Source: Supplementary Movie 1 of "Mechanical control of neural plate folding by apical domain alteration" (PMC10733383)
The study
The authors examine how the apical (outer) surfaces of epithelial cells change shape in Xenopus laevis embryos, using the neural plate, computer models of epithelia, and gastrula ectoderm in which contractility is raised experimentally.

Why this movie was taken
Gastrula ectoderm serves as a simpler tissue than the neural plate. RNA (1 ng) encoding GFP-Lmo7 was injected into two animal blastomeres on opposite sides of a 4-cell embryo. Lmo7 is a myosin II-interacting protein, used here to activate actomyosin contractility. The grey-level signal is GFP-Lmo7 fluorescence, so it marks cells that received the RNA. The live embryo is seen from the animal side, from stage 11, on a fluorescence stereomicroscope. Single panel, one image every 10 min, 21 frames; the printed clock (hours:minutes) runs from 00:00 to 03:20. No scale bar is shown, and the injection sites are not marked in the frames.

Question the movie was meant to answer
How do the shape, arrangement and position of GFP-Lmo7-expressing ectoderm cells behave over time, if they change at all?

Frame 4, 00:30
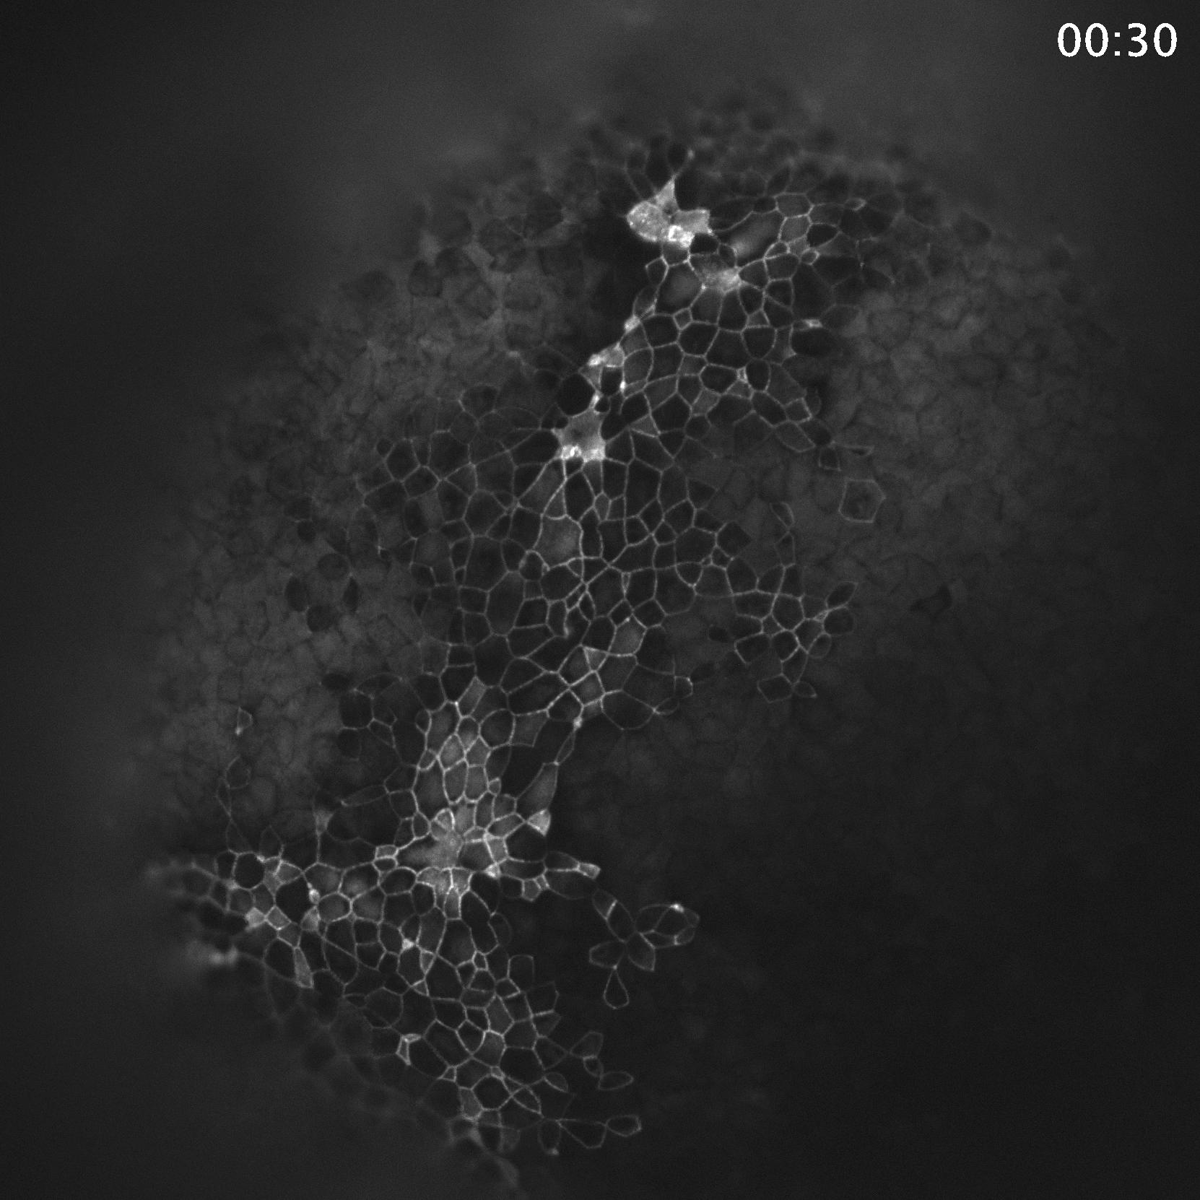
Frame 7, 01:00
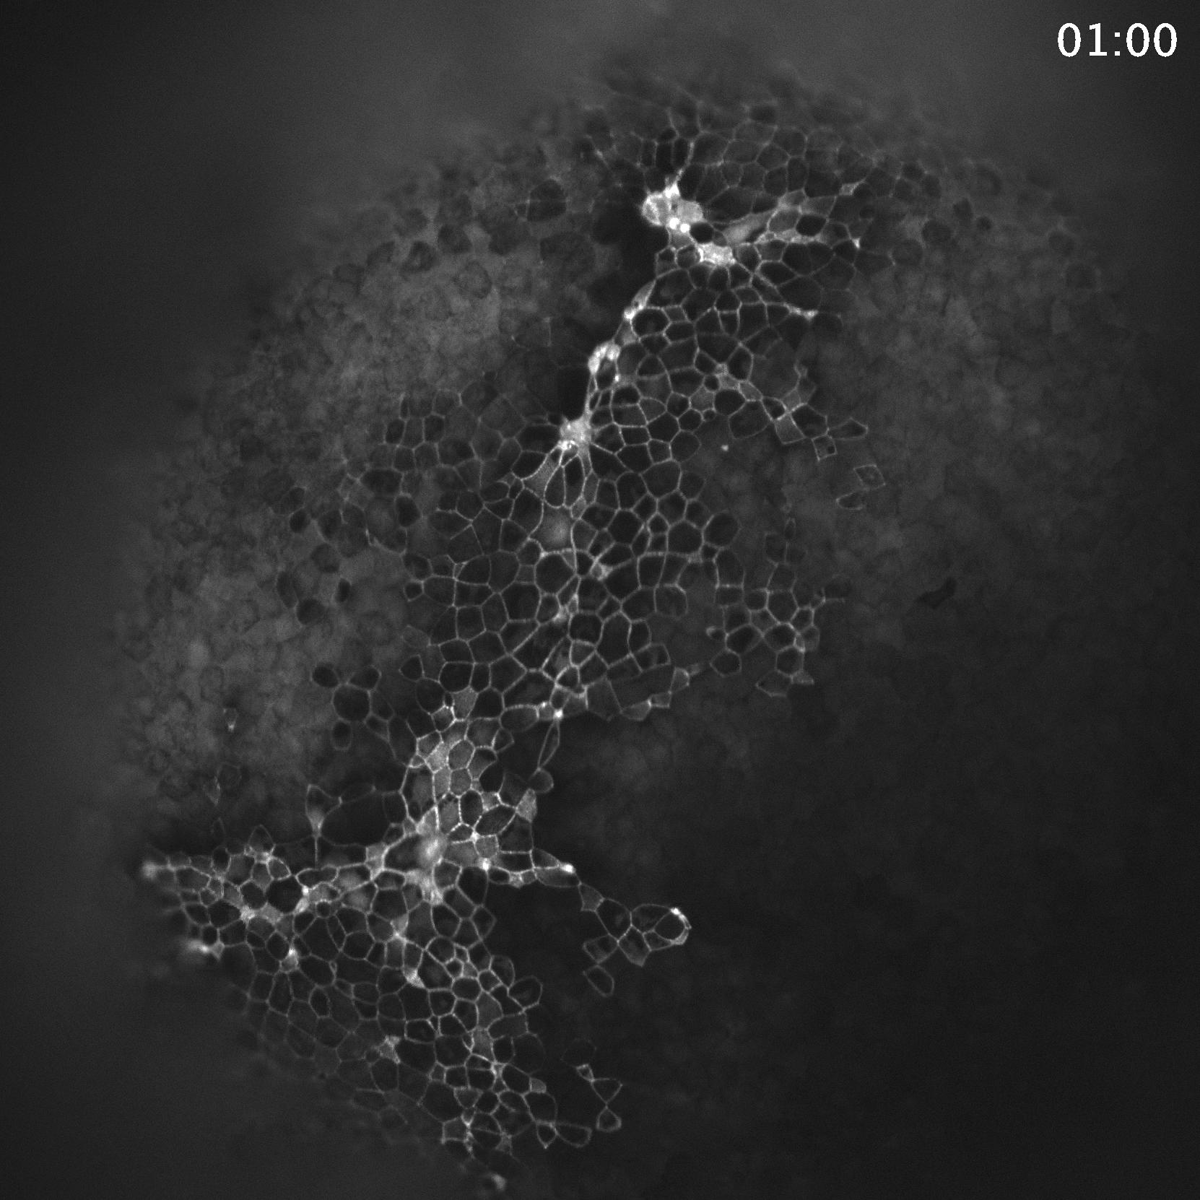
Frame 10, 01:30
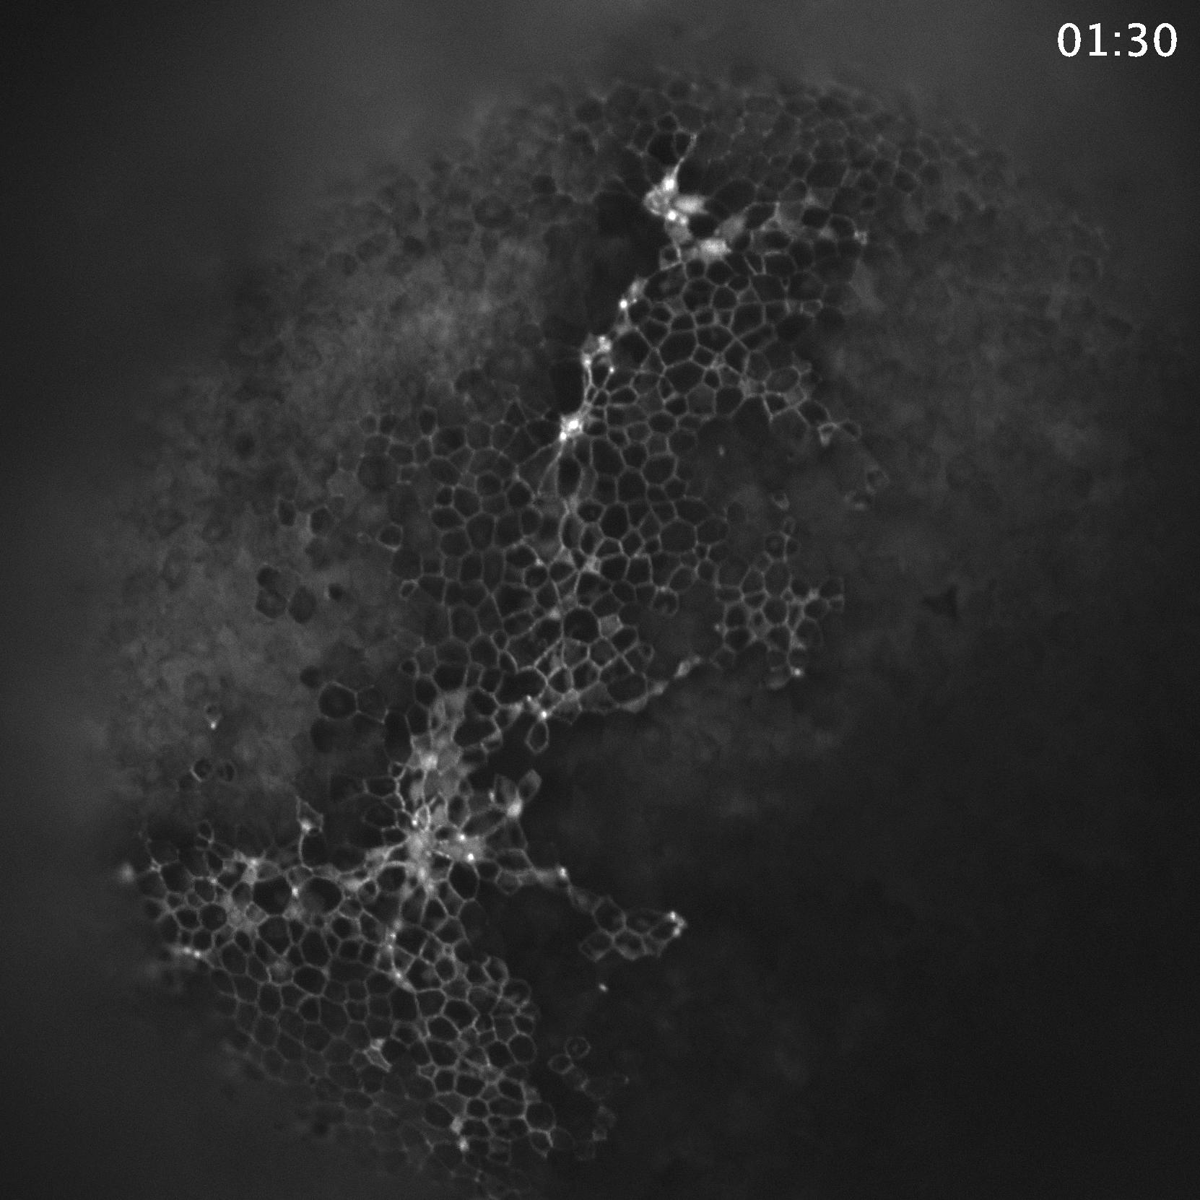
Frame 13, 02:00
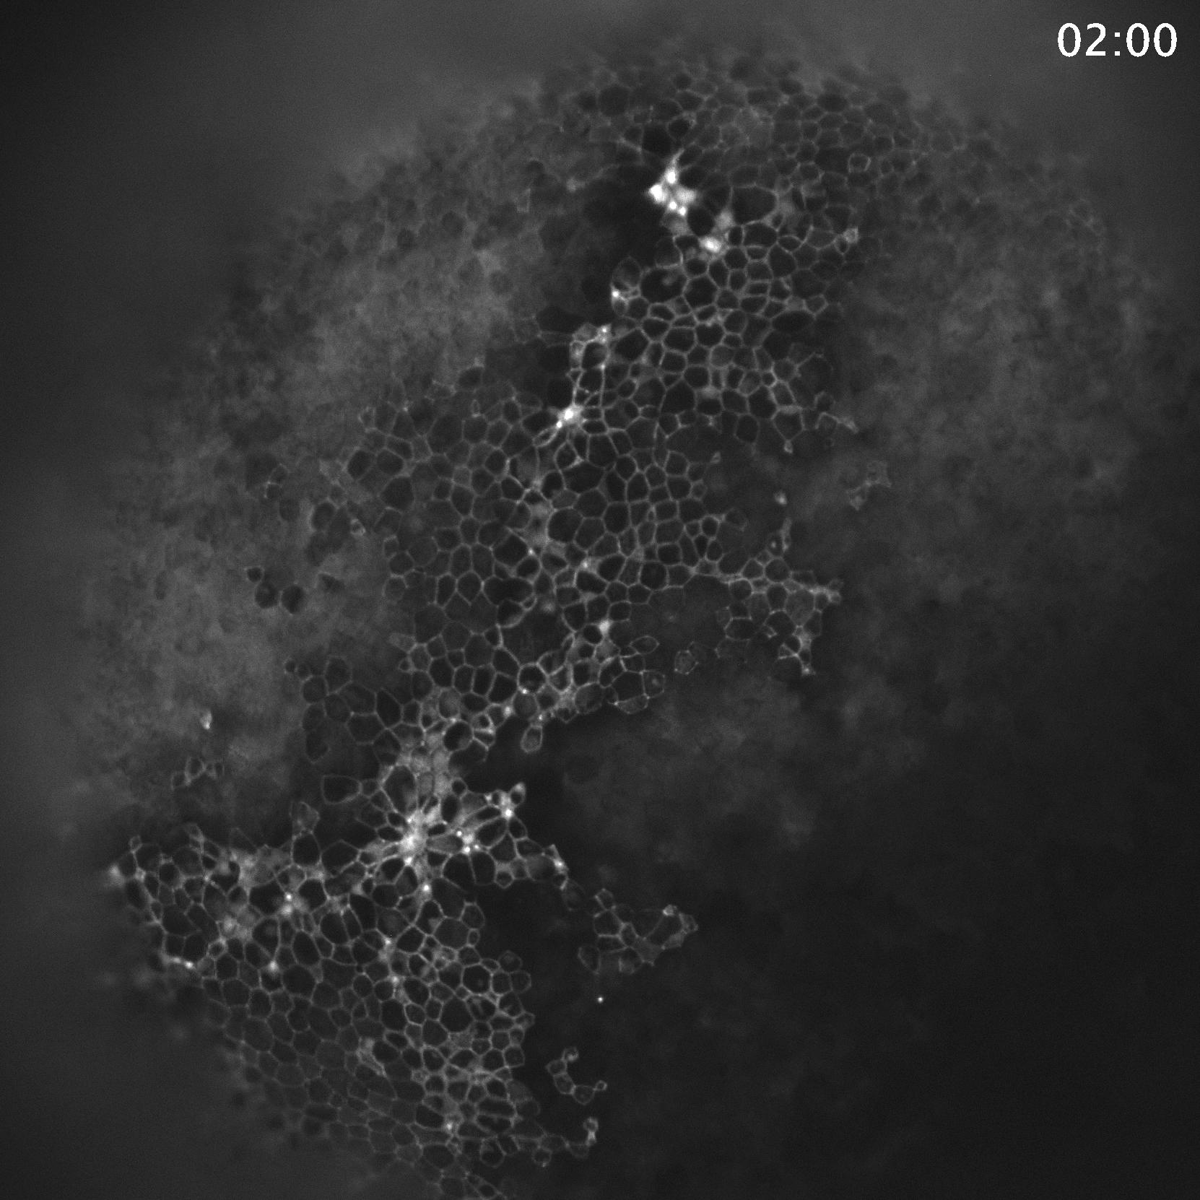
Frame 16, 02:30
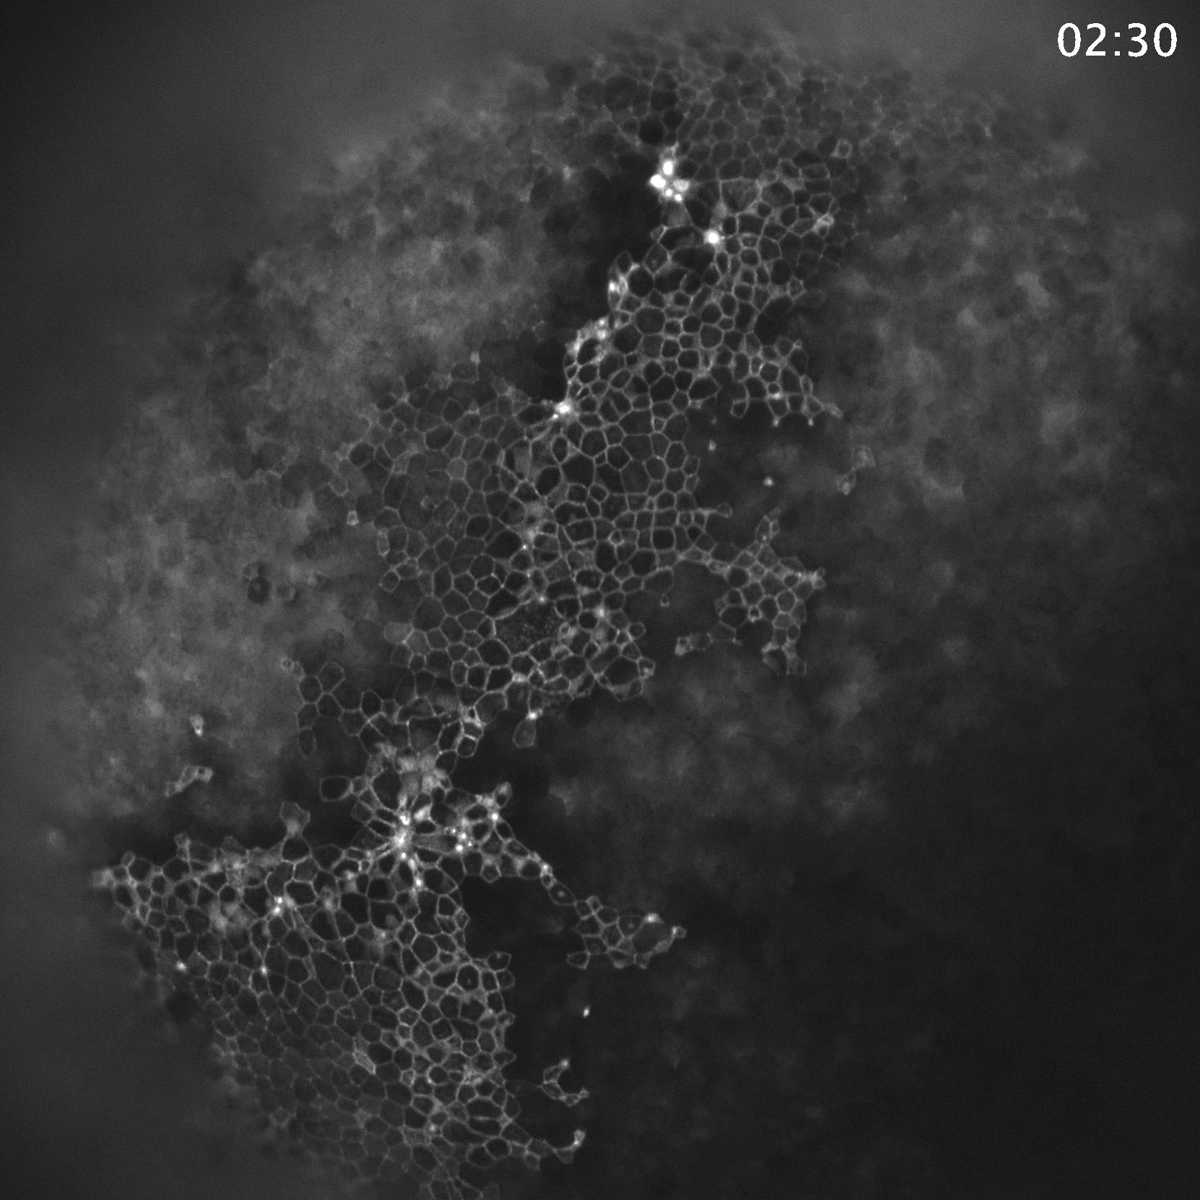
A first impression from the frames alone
Single apices constrict strongly while attached neighbours of the same clone stay open or elongate toward them. Seen: separate GFP-Lmo7 cells compact to bright foci at different times (axial cell by about 01:00-01:30, hub around 02:00, mid-band star around 03:00), with wedge-shaped or elongated marked cells pointing at each focus. No shared furrow appears. Established: adherens junctions pass contractile force between neighbours. Inference: raised contractility is resolved as a tug-of-war in which small differences are amplified, so one contractile clone gives both small and stretched apices. Unequal RNA inheritance could explain who wins without any feedback.

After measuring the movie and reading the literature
Shrinking frog cells with neighbours pointing at them
In one frog embryo made to over-contract, neighbours point like spokes at three shrinking cells or clusters, but only at one of the three did the pointing clearly appear together with the shrinking; the source paper already describes the general tug-of-war.

Raising contractility in an epithelium need not shrink every cell alike. Here some GFP-Lmo7-rich apices close while attached marked neighbours stay open and taper toward them. The claim needs three things: that the stars exceed chance, that stretch follows constriction, and that small differences are amplified. Only the first holds at all three foci examined.

Stars: at 3 of 3 foci, cell edges point at the focus more than at random places in the same band at some time. The foci were picked by the first reader and outlined by hand, in one embryo.

Order: this fails or stays open at 2 of 3. The axial cell shrinks gradually from 2741 to 331 px2 over frames 1-9, but its neighbours already point at it in frame 1 (0.20; random 99th percentile 0.12). The hub was already radial at frame 2 (99th percentile), lost it, and regained it by frame 13; its shrinkage was not reliably measured. The mid-band star fits. Its apex stays at 850-1000 px2 for frames 14-18, then is 331 px2 ten minutes later, while alignment goes from 0.00 to 0.33 and tissue converges locally by 39% against 2% across the band. Even here weaker alignment came and went at frames 15-16. GFP in the outline also halves, so sinking or ingression remains possible.

Amplification: the data lean against it. Area spread in the segmented clone does not widen (CV 0.64 to 0.56), and larger apices shrink more in 6 of 6 time windows. Starting GFP predicts shrinkage in 1 of 6 windows and the reverse in 3. Caveats are real: bright apices segment poorly, tracking drops collapses, and regression to the mean mimics the size effect. Both growing and shrinking cells are nevertheless present among tracked cells.

Other movies, viewed but not measured: small apices beside open ones appear in 2 of 4, both with Lmo7 sheets; isolated mosaic cells shrink (11); no focus was noticed in the ZO1 control frames sampled (9). No full star was noticed in any of the four.

The source paper states the general result, calls it a tug-of-war and plots constricting and expanding cells; it also suggests slight contractility variation as an origin (26). It reports a furrow in this embryo (17, 20), against 'no shared furrow'. What remains is one stall-then-collapse, one cell of three. Force, myosin and cause are untested. A faster confocal stack with a myosin reporter would separate constriction from ingression.

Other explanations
(a) Amplifying feedback (reader's inference): about 10%. For: mid-band stall then collapse. Against: no broadening; larger apices shrink more in 6 of 6 windows; foci are bright from early on. No direct test available.
(b) The mid-band cell ingresses or dies rather than only constricting: about 30% for that cell, can coexist with the best explanation. For: speed; GFP in the outline halves, 53k to 27k (axial 129k to 55k over f1-9). Against: a small bright outline remains at f19-21. No depth data.
(c) A failed or recent division sets up the mid-band collapse: about 10%. Waist at f9, one body at f10-11, but focus is softer then.
(d) Focus or display artefact at f18-19: under 5%; junctions sharp, motion ordinary (34, 35).
(e) Wedges pre-exist as packing or axis alignment: about 30% at the axial cell (aligned at f1), 20% at the hub (aligned at f2), 5% at the mid-band star.

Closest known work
Nearest, opened: PMC10733383 (source). Same embryo and same constrict-and-stretch idea. Left as new: radial timing around single foci and one stall-then-collapse (1 of 3 foci).
PMC8284804 (opened at passages): Drosophila ventral furrow, constricted among unconstricted cells, cell elongation along constriction chains, tensile feedback; normal tissue, chains rather than single stars.
Abstract only: PMC3839891 (Lulu RNA, ectopic constriction in Xenopus ectoderm; 31-33), PMC9010020 (mosaic shroom3; 33), PMC12448316 (active Mrtfa; 31, 39). Neighbour behaviour was not checked in these, so they could already hold the same thing. The earlier Lmo7 paper was not found by search (31, 39).

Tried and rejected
Area broadening: not seen (27), weak because bright apices segment badly. GFP as predictor: significantly negative in 1 of 6 windows, positive in 3 of 6 (29). Start area: opposite to amplification in 6 of 6, confounded by regression to the mean. Threshold-based focal area (28): jumps with neighbouring bright fragments; replaced by hand outlines for axial and mid-band (36), not replaced for the hub. Fixed-ring index: focal outline enters the ring and under-reads early frames; kept only for the hub. MOESM5/6 automatic areas discarded (30). MOESM7/8 viewed, not measured.

